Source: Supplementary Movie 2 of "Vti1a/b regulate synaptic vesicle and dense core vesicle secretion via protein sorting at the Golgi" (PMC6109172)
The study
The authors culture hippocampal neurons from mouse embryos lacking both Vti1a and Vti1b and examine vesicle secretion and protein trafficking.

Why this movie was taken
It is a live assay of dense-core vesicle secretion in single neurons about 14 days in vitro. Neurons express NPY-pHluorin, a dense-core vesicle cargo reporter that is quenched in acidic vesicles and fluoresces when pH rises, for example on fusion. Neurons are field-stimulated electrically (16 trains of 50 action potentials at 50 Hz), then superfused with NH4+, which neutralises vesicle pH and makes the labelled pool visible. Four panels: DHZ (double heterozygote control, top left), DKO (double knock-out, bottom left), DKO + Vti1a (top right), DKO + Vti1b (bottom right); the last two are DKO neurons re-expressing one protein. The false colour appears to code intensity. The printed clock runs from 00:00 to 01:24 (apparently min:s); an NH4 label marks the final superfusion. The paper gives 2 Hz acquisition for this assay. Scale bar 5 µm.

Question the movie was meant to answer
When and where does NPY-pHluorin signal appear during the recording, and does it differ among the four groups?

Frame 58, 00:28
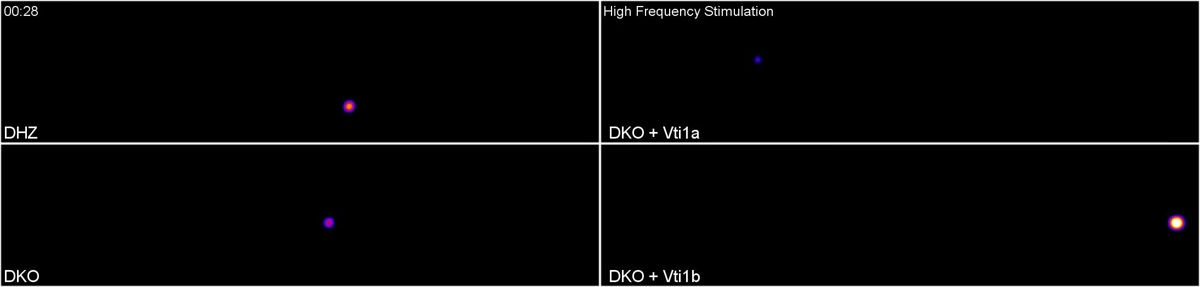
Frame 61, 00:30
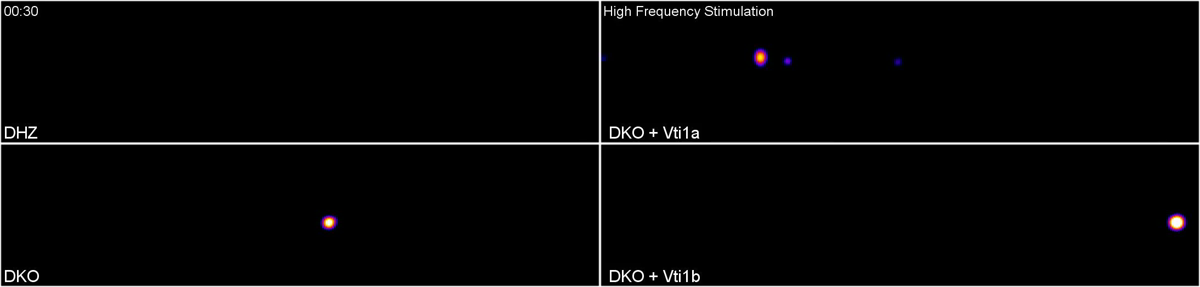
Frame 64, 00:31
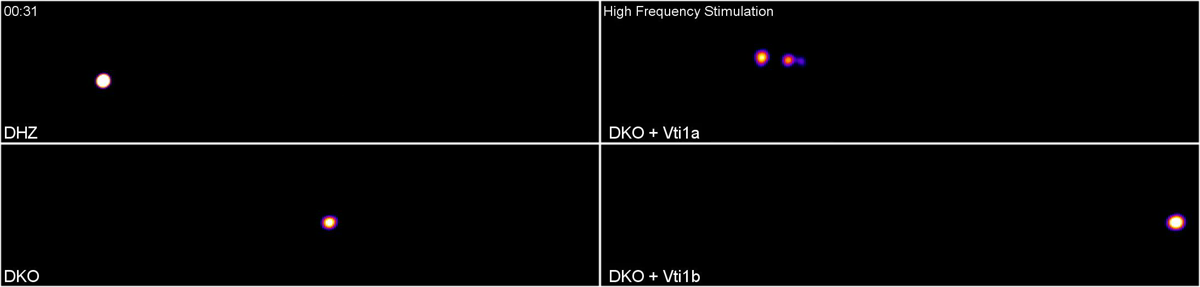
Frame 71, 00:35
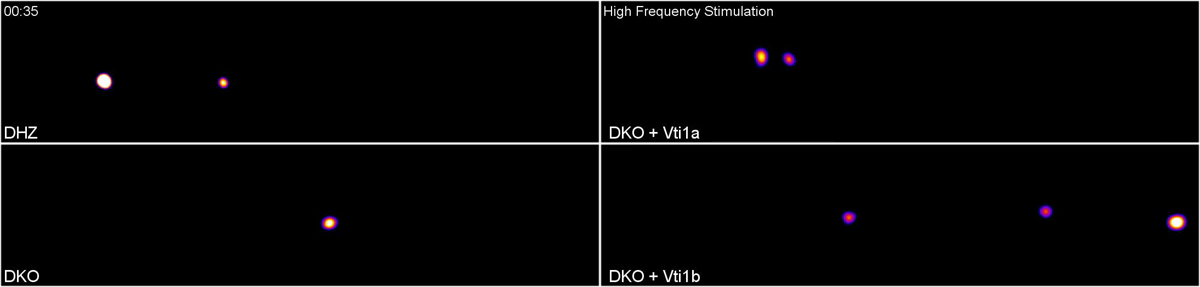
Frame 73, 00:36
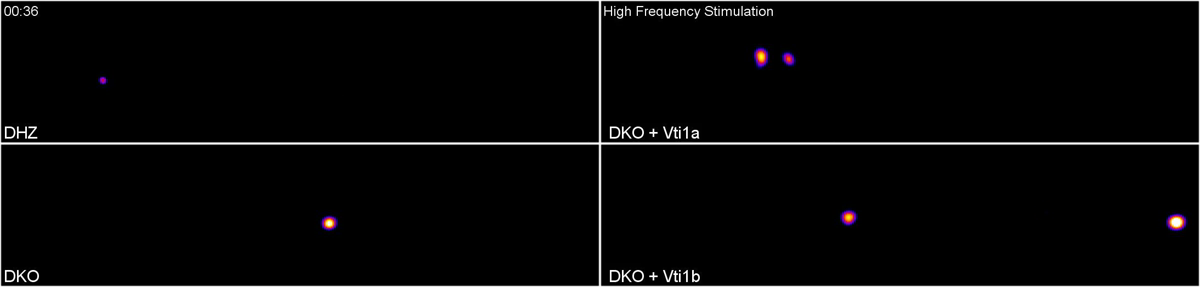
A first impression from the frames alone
Bright, long-lived release event in a neurite whose vesicle pool is mostly dim. Frames show: the only DKO event reaches near display saturation at its core and stays visible for about 50 s. NH4+ later shows mostly dim puncta, with the brightest elongated cluster at or next to that site. Established: NPY-pHluorin brightness depends on both pH and the amount of cargo. Inference: Vti1 loss may give uneven loading rather than uniform dimming, with a minority of well-loaded vesicles or an accumulation site supplying the detectable release. Alternatives are a multivesicular cluster, a large mis-sorted endosome-like compartment, or detection that favours bright vesicles. It matters because average pool intensity would then misstate how much cargo each fusion releases.

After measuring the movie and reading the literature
Long bright release event beside a vesicle cluster
In one mutant neurite whose stored vesicle clusters are mostly dim, the only visible release spot is bright, lasts 52 seconds and lies next to the brightest cluster; the paper already reports normal-sized release signals with dimmer stored puncta in the mutant, and one event cannot show that vesicles are unevenly filled.

First, what could not be tested: whether release in null neurons favours well-filled vesicles. That needs many events matched to local vesicles, and a pH-insensitive cargo tag. The movie gives 1 event in 1 null neurite. 

Dense-core vesicles carry neuropeptides. Here a reporter lights up when a vesicle opens, and ammonium then reveals the remaining pool. The first reader saw a bright, long event in a null neurite whose pool is mostly dim, beside its brightest cluster. The pixels confirm this. The event runs from frame 57 to 160 (52 s), saturates the display, falls to about 40%, partly recovers and ends before ammonium arrives. Median stored punctum is 89 display units against about 120 in the other three panels. The event lies about 0.4 µm from the nearer lobe of the cluster; registration across ammonium is not good enough to say it is the same object. 

Is it unusual? In brightness, no: about sixth of 14 sites. In length, 3 of 14 sites exceed 40 s, two of them in rescue panels. Its rise, 3 frames, matches the large events elsewhere. In place, somewhat: only 2-4% of labelled area, or 6-12% of pool signal, is as close to something so bright. That is stronger than I first estimated. But the 13 sites in other panels show no such preference (2-3 in the top 10%), and one of those is still lit by its own event. 

The source paper has the population data. Null events have unchanged amplitude (1.25 vs 1.18) while stored puncta are half as bright; the authors conclude fewer vesicles with unaltered loading. Electron microscopy supports fewer vesicles per synapse at the same diameter, and related work ties punctum brightness to vesicle number. The reader's broader point, that pool brightness does not report cargo per release, is therefore already published. 

Three facts cut against full confidence in normal loading. Amplitude is normalised to baseline. The null amplitude histogram looks slightly wider at both ends by eye. The commonest punctum brightness falls in null neurons for both NPY and endogenous BDNF, although the pool correction takes that mode as one vesicle. So uneven loading stays possible, at about one in ten, but is an inference that this movie neither supports nor excludes. Also, 52 s is far from the null average of 5 s, so the example is unrepresentative. Real, mostly reported, of low interest.

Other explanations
1. Uneven loading with release from a well-filled minority (about 12%). For: points 1-4 above. Against: paper calls amplitude distributions similar; DCV diameter equal; 1 event only; no spread of loading measured. 
2. Local effect: more vesicles or release sites at the big cluster, normal loading (about 10% as a distinct cause). For: pool-weighted chance 5.7-12.1%. Against: no general preference, since only 2-3 of 13 other sites lie in the top 10% of area and mean chance is 0.42-0.60; one of those, (852,216), is still lit by its own event when NH4 arrives. 
3. Mis-sorted endosome-like or multivesicular compartment (about 8%). For: 52 s plateau, partial recovery, neighbouring cluster. Against: spot-sized; similar long sites in rescues; no second marker. 
4. Detection bias (about 7%). For: counting threshold 3 sd, black level clipped. Against: DKO histogram retains low-amplitude events. 
5. Display artefact for the whole event (about 3%). For: saturation, held tail. Against: same event in Fig 3a and over 100 frames.

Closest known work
Nearest, opened: PMC6109172 (source). Same: dim puncta with unchanged event amplitude, and this very event in Fig 3a. Left as new: only the location of 1 event beside the brightest cluster, which is anecdotal. 
PMC6187028 (opened in passages): confocal ChgB puncta intensity scales with number of dSTORM-resolved DCVs; control neurons. 
PMC10495110 (opened in passages): tomosyn DKO has a 28% smaller NH4 pool and unchanged event peak, read as unchanged NPY loading; fusion number not reduced. 
PMC9718741 (opened in passages): Vti1a/b DKO lowers NPY-SEP in soma outside Golgi; no event-by-cluster analysis seen. 
PMC7890040 (opened in passages): protocol for this assay, measuring event duration and intensity; no Vti1 data. 
PMC4871572 (listing only): EARP/EIPR-1 in DCV cargo sorting, C. elegans.

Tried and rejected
First colour inversion had large residuals; replaced. My earlier suggestion of temporal smoothing is withdrawn: two DHZ sites rise in one frame. My earlier statement that the DKO amplitude histogram has no high tail is withdrawn. My earlier chance estimate of 1 in 4-7 is replaced by 2-4% area, 6-12% pool-weighted. The first location test had a positive control contaminated by the printed DKO label and was rerun clean. Absolute event-to-pool ratios were not interpreted: saturation, unknown panel scaling, incomplete NH4 rise. Five searches found nothing closer.

